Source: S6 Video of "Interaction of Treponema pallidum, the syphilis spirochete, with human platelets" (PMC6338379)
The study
The authors mix live Treponema pallidum, the syphilis spirochete (grown in rabbits), with fresh platelets from healthy human donors and film them by darkfield microscopy to ask whether and how the two interact.

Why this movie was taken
It is one of the recordings made before the plasma under the coverslip reached steady state, when currents can carry unattached treponemes and platelets across the field. Some platelets stick to the glass slide by themselves. Treponemes are thin, helical cells; platelets are disks when inactive, and rounded with projections or spread thin when activated. Single grey panel, 1000x magnification, about 4 µL of sample under a coverslip. There is no stain or fluorescent marker: brightness is scattered light, and small platelet microparticles can also scatter light. The frame interval and playback speed are not stated, many frames are repeats, and no clock or scale bar is seen in the first and last frames.

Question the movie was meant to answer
How do individual treponemes move while the plasma is moving, and does their position or speed depend on whether they contact a platelet?

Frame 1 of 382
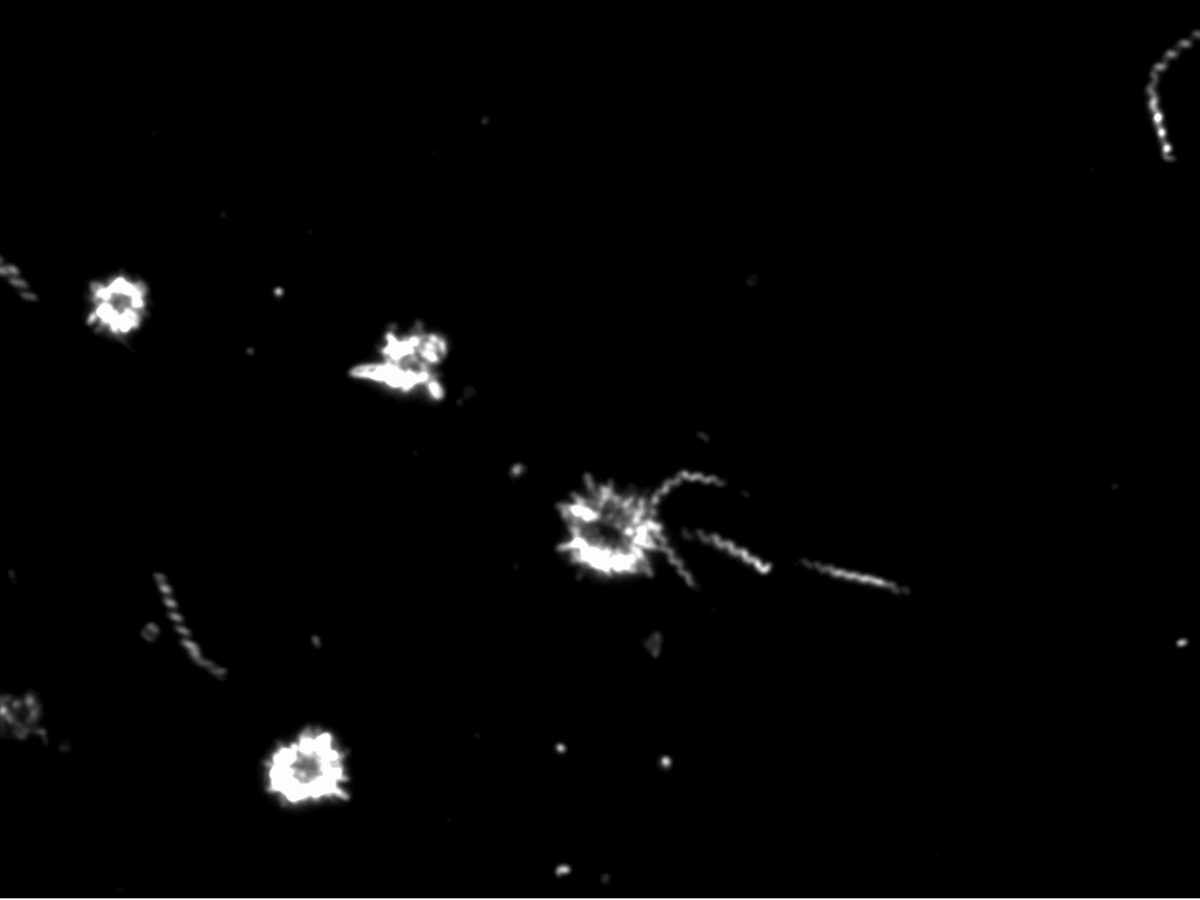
Live *Treponema pallidum* cells share a thin film of plasma with human platelets that have already activated. Each treponeme is a helical cell, known to be roughly 6-15 µm long and about 0.2 µm wide. Flagella lying between its inner and outer membranes rotate and flex the whole body, so it can swim without external flagella. Platelets normally circulate as smooth disks; on activation they rebuild their actin cytoskeleton, push out projections and stick to surfaces, including glass. Here most of the bright platelets are ringed with short spikes, and one irregular group is probably a small aggregate. The fainter small particles may include platelet microparticles.

The largest spiky platelet is the key site: two treponemes appear to reach its margin, a third has its near end close by, and a fourth lies farther out, roughly in line with the third. All four are on the same side, which could reflect plasma flow trailing tethered cells downstream, but one still frame cannot show flow or prove attachment. Other treponemes, such as the gently curved one between platelets, have no visible platelet contact and serve as comparisons. If contact anchors treponemes, those at the platelet should hold position while free ones drift with the current, along with unattached particles.

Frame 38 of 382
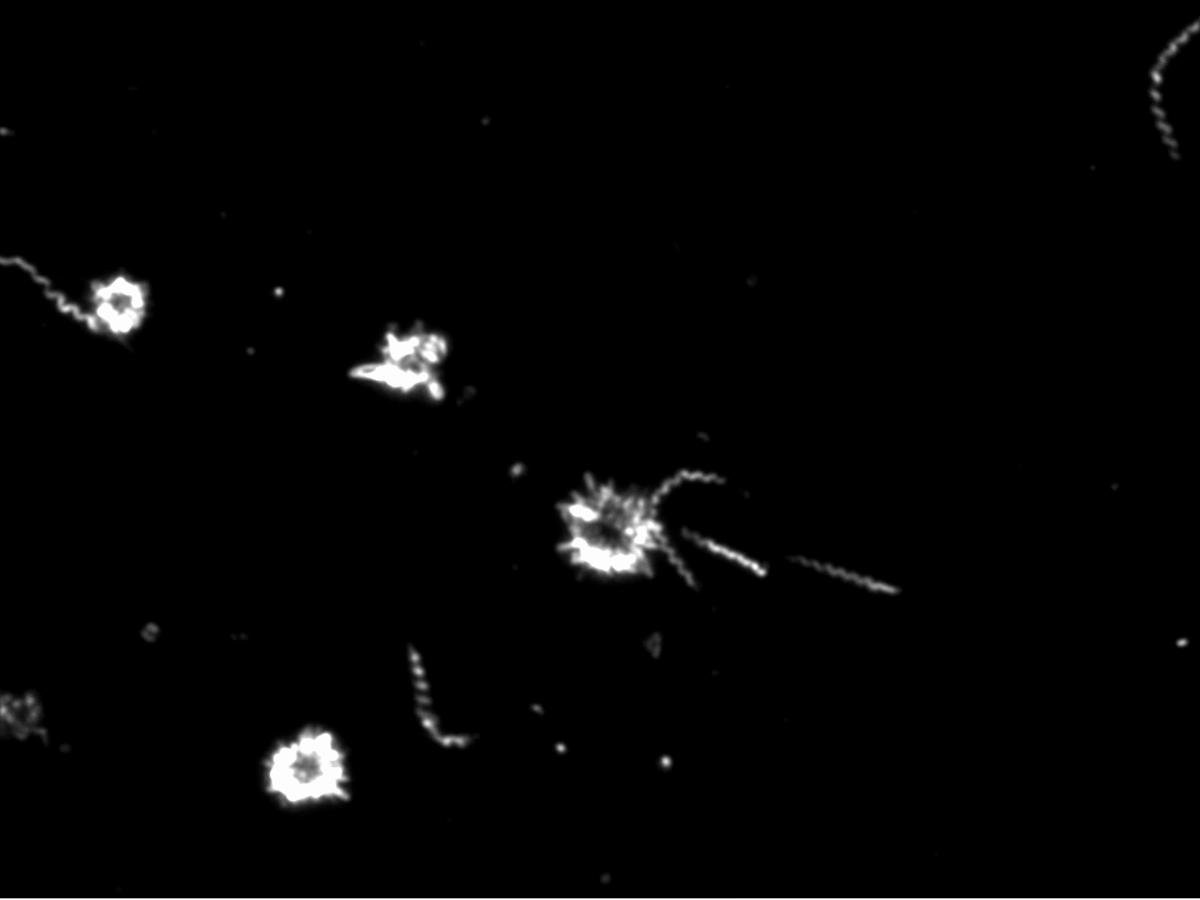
Plasma is flowing past the stationary platelets, and it carries the free treponeme along. This cell travels most of the way from its starting place toward the region below the large spiky platelet, and a small particle ahead of it covers nearly the same distance in the same direction. Flow therefore probably accounts for most of its travel, although its changing bend could reflect flagellar activity, shear or both.

Another treponeme enters from upstream and its leading end reaches the small ringed platelet by about frame 13. That end then stays at the margin while the free cell keeps drifting, and the body shifts between straighter and more kinked waves, probably flagella-driven. Adhesion would explain the arrest, but because the cell lies upstream, flow could also be pressing it against the platelet.

The treponemes beside the large platelet hold position on its downstream side, supporting the earlier flow idea. The outlying fourth cell also stays nearly in place without visible platelet contact, so glass attachment remains possible.

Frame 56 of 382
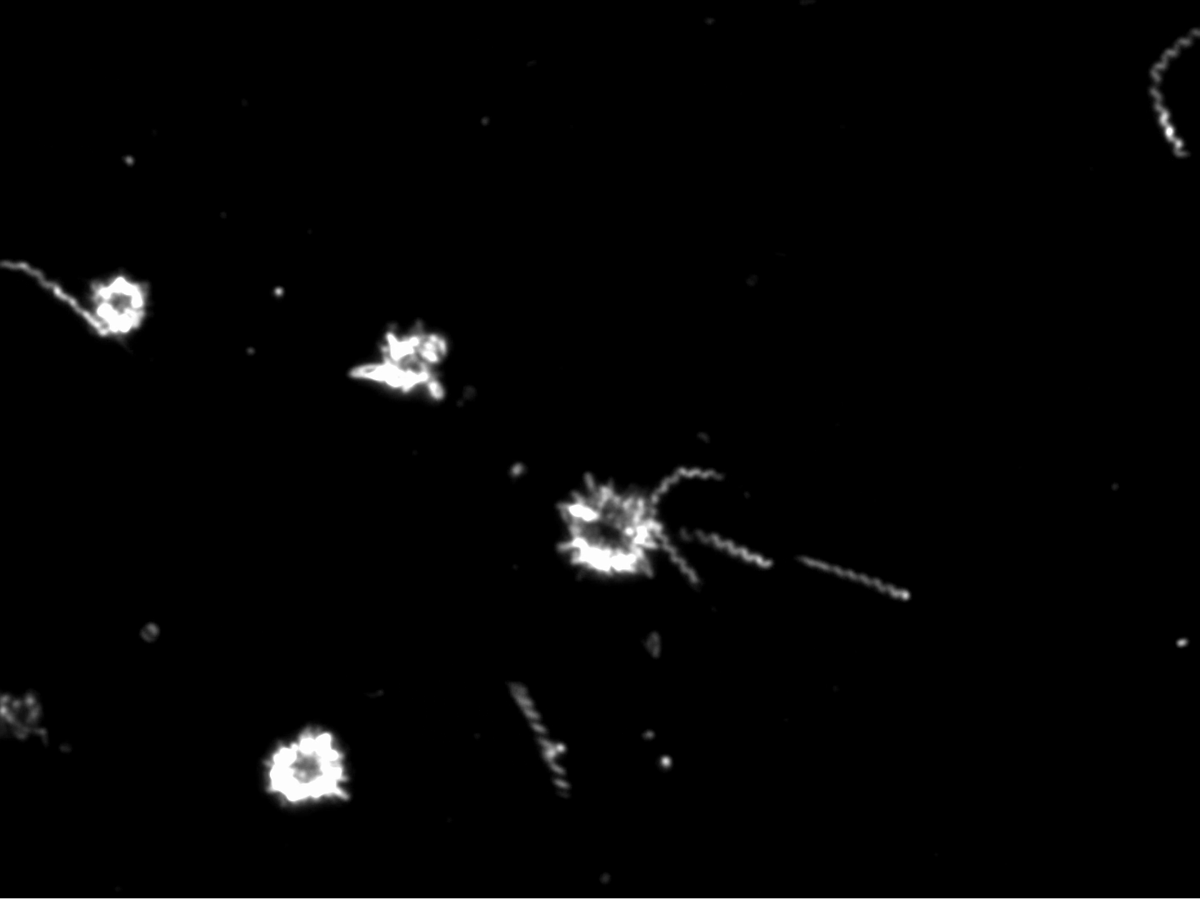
The plasma flow separates held treponemes from free ones. The free treponeme moves farther downstream, nearly matching a small particle ahead of it, so transport by the current still explains most of its travel. Its sharp bend opens into a nearly straight helix as it drifts; flagellar torque or shear could do this. In the current frame it overlaps a stationary particle, but nothing yet shows that it has caught on it.

The treponeme at the small ringed platelet keeps its leading end at the margin, shifting slightly along it, while its body alternates between straighter and wavier shapes. Contact therefore appears to limit its travel without stopping its bending, though adhesion and pressing by the flow remain unresolved.

Downstream of the large platelet, the third cell's far end swings more than its near end, suggesting a hold near the platelet. The fourth rocks and slips slightly downstream, so it is probably restrained loosely, perhaps by glass or an unseen tether.

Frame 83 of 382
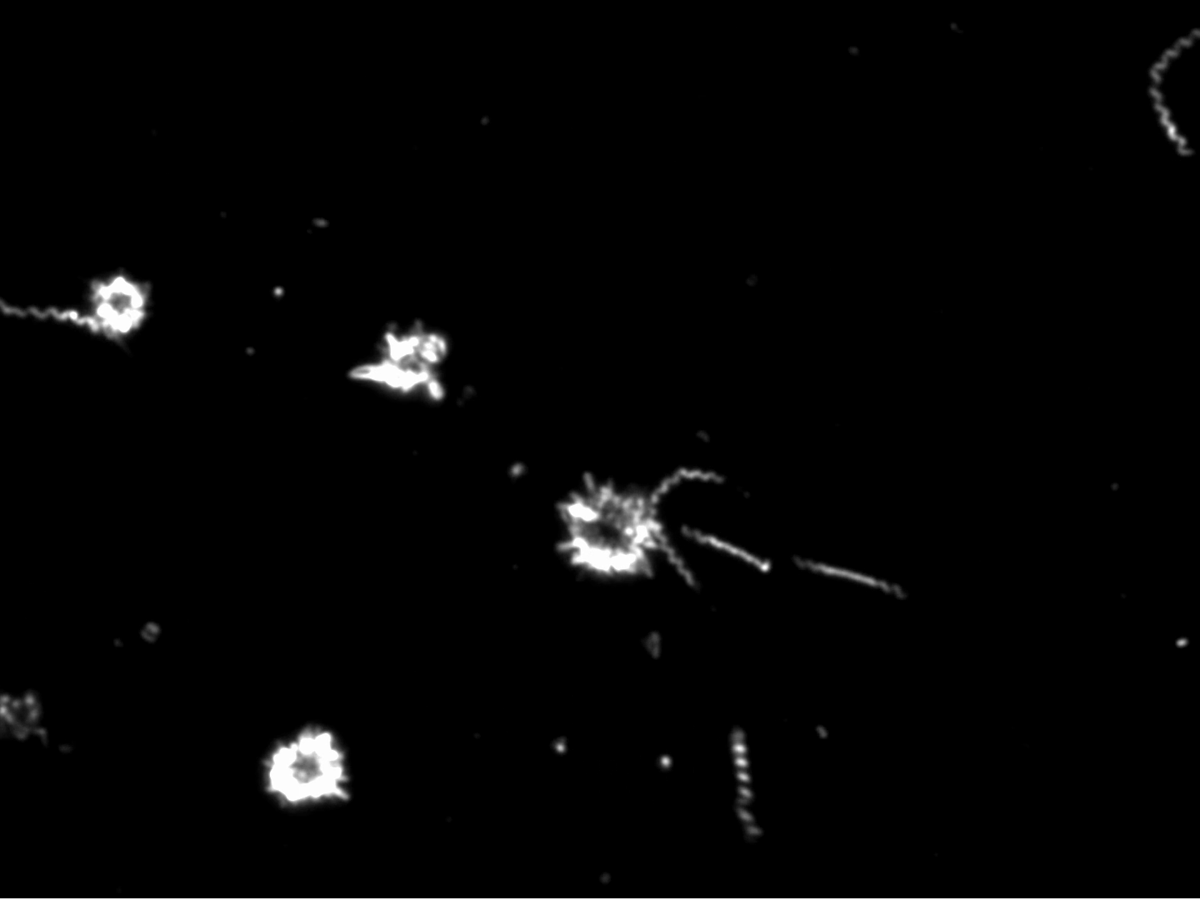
The plasma current carries the free treponeme past both stationary particles in its path without catching on either, so the earlier overlap was not a capture. It travels nearly broadside, turning further across its direction of movement, and two drifting particles cover similar distances over the same interval. Since swimming would mainly drive a treponeme along its long axis, flow explains this travel better, even if its flagella are active.

The treponeme at the small ringed platelet keeps its leading end near the margin while its visible body swings toward the line of flow and develops clear, regular waves. This supports a local hold with the body still flexible, but its other end is out of view and could be restrained too.

Downstream of the large platelet, the third and fourth treponemes change between visibly coiled and smoother forms, probably through flagellar rotation. The fourth rocks without further net slip and still has no visible platelet contact, so platelet binding is not the only possible anchor.

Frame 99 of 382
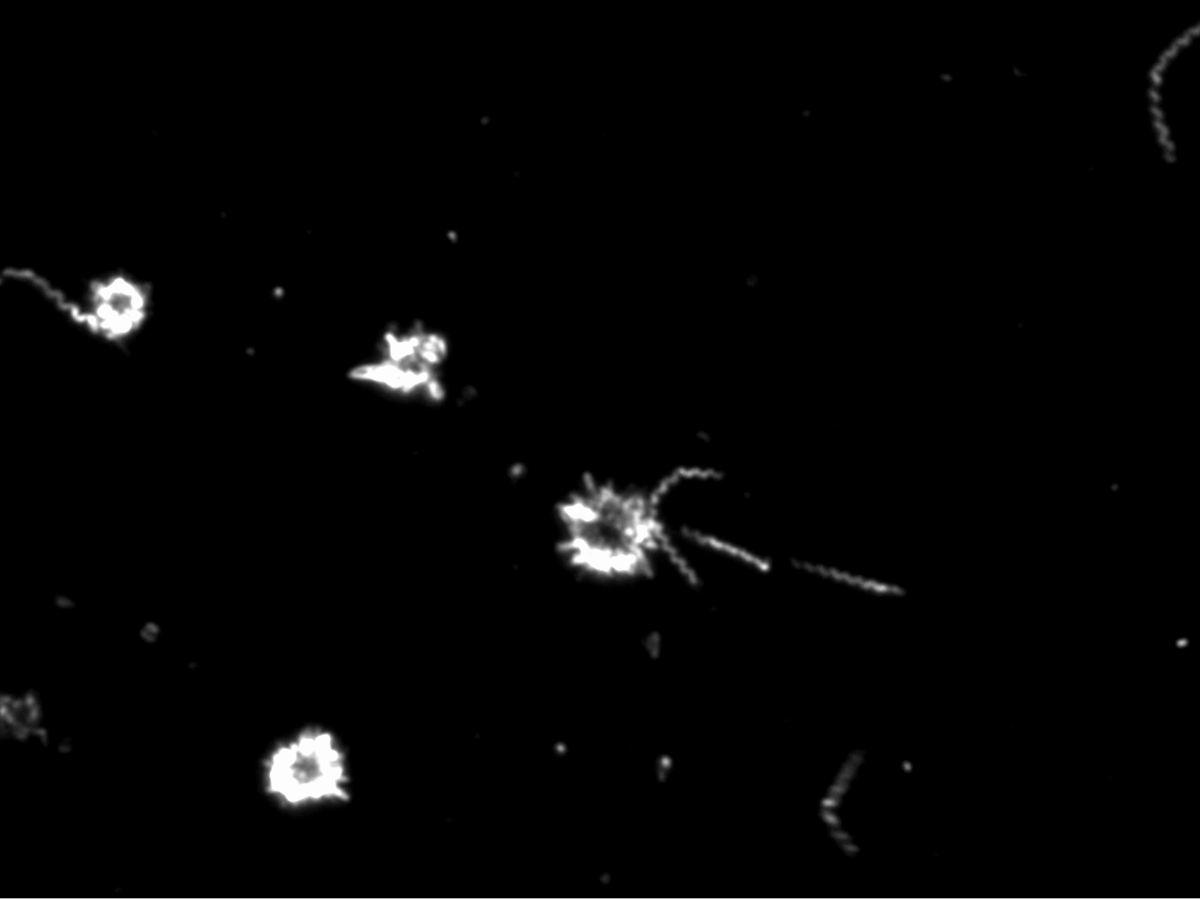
The free treponeme keeps drifting downstream at a fairly steady pace, covering slightly more distance than a nearby particle, while another particle near the irregular platelet group travels farther. Local flow, perhaps varying with depth in the film, therefore still explains its travel. Its body is not passively rigid, though: a kink appears near one end and becomes a mid-body V with no platelet in contact. Flagellar rotation probably drives this flexing, with shear possibly contributing.

At the small ringed platelet, the other treponeme keeps its end at the margin while its more distant body swings sideways, across the flow, and curves. The contact thus behaves like a pivot, and any restraint farther along must be loose or beyond the visible part. Adhesion still cannot be separated from pressing by the flow.

The treponemes downstream of the large platelet stay in place. A treponeme at the edge of the field, far from visible platelets, also swings its visible end without drifting away, so platelet contact may not be the only restraint; its other end is hidden.

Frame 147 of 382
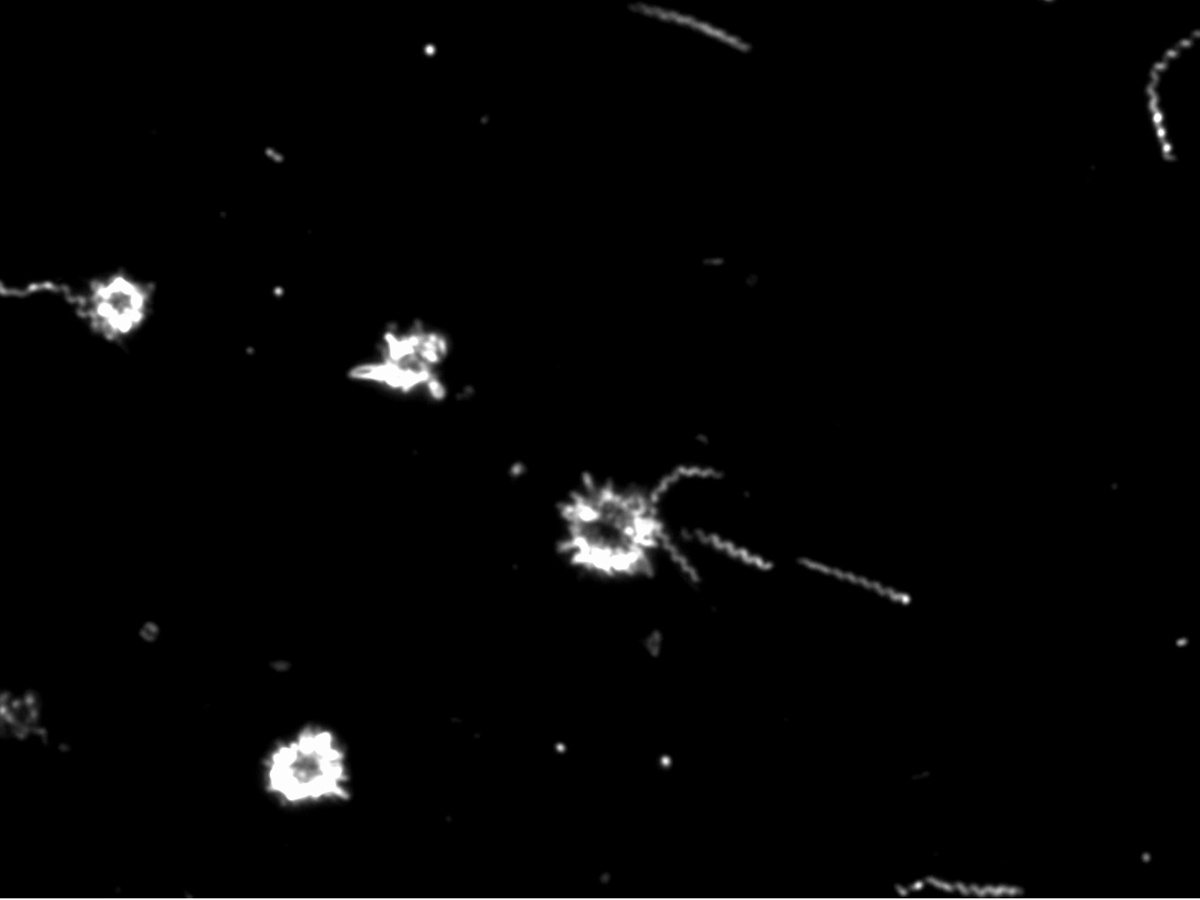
The previously free treponeme now appears to be held at one end while plasma keeps flowing. It drifts until about frame 115 as its V-shaped body opens, and then its lower end stays almost fixed. The rest of the cell swings around that end until it trails nearly along the flow, while a nearby particle continues downstream. Drag on a cell held at one end would produce this weathervane-like turn, so the arrest probably reflects a new attachment. No platelet is visible there, so glass is a plausible anchor, but the pivot lies at the field edge and a hidden contact cannot be excluded. A kink later appears near the held end, so the body still flexes.

Meanwhile, another treponeme enters on the far side of the field and drifts steadily without platelet contact, broadly in step with suspended particles. The cell at the small ringed platelet keeps its contact while its body arches and straightens. Those downstream of the large platelet show no clear net travel. Platelet contact fits restraint, but does not appear to be the only cause.

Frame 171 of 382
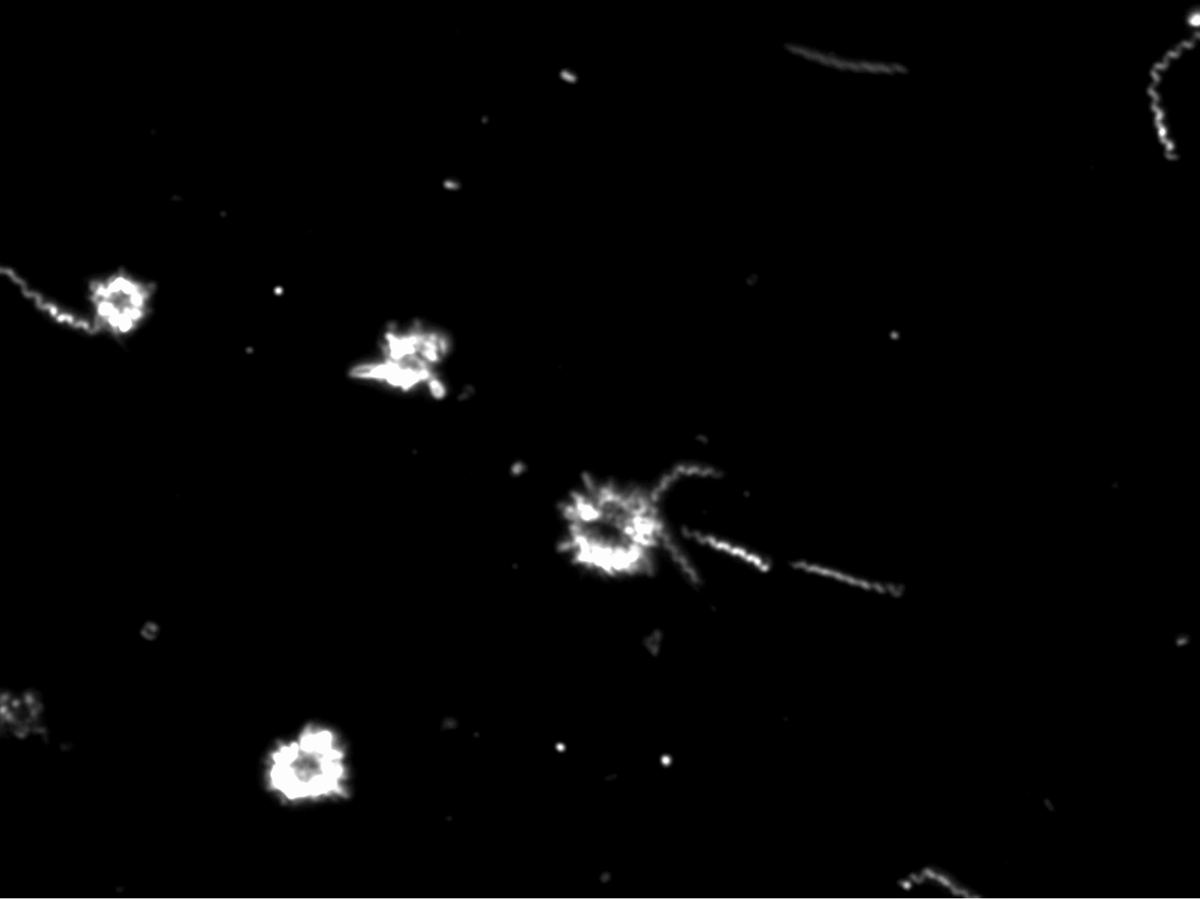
The flow still separates held treponemes from free ones, and the held cells keep flexing. At the small ringed platelet, the treponeme shifts its contact from the upstream margin toward the underside by about frame 159, then stays there while its farther body lifts and its coils sharpen. Part of the fringe beside the platelet disappears as it shifts, so that fringe was probably the treponeme's own looped end. A mobile or renewed contact fits better than one rigid anchor, although the flow could still be pressing the cell there.

The free treponeme near the far side keeps drifting without platelet contact, turning closer to the flow direction. It covers slightly more distance than one suspended particle and less than another, so the current explains its travel without needing directed swimming.

The newly arrested treponeme keeps its end in place while its bent body swings partly out of view, strengthening the case for attachment away from any visible platelet. The cells downstream of the large platelet show no lasting displacement.

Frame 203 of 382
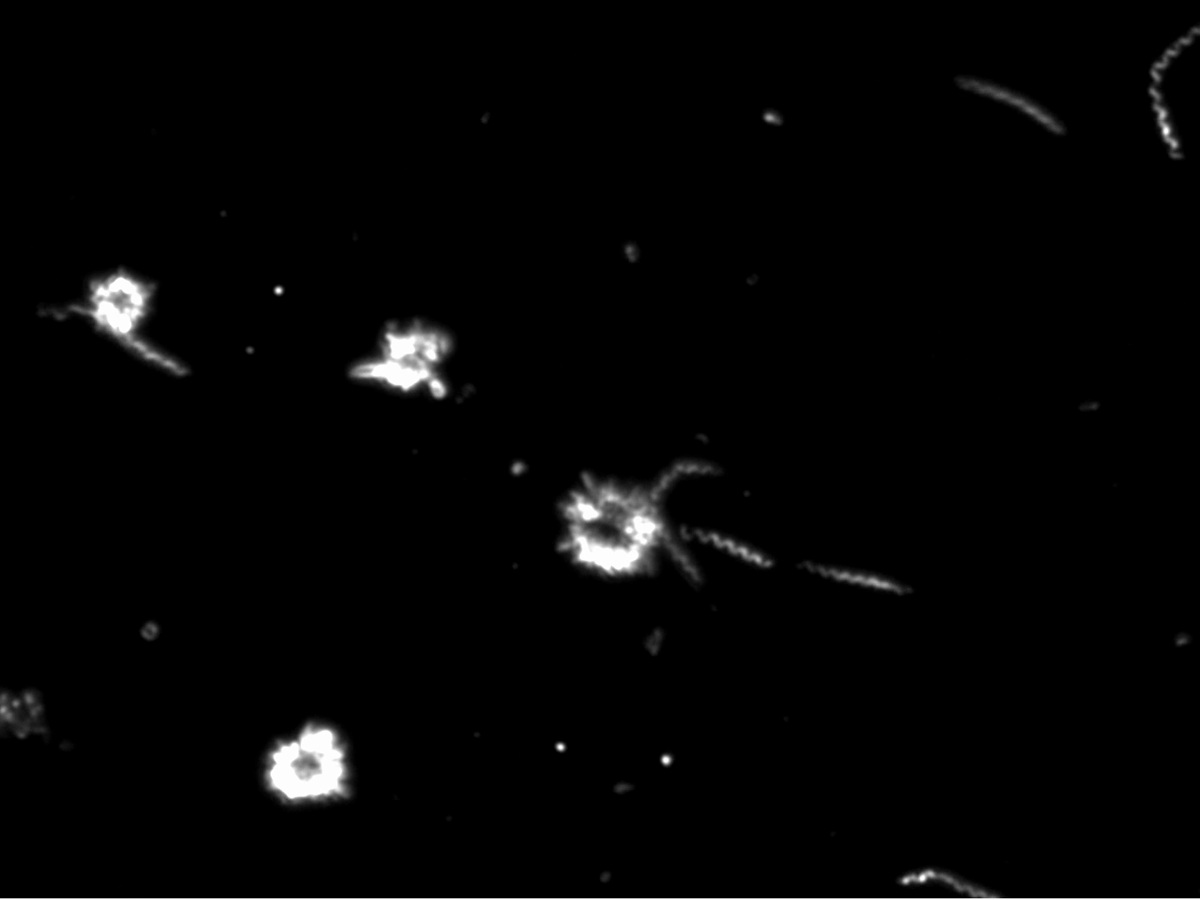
The treponeme at the small ringed platelet now slides past it in the direction of plasma flow without letting go. Its leading end moves from the platelet's underside well out on the downstream side, and its trailing end comes into view by about frame 192, so mid-body now touches the platelet. The hidden end was therefore not firmly anchored, as an earlier note allowed. The leading end advances only about half as far as the free treponeme and nearby particles, so the contact brakes the cell rather than fixing it.

Pressing head-on against an obstacle no longer explains the hold well. Weak bonds that break and re-form along the body would, perhaps helped by adhesins moving in the fluid outer membrane, though steric friction remains possible. Flow probably pulls the cell, and flagellar rotation could assist; both arms keep bending.

The free treponeme drifts on, bowing and tilting. The cell arrested away from platelets keeps its end fixed, and those beside the large platelet stay in place.

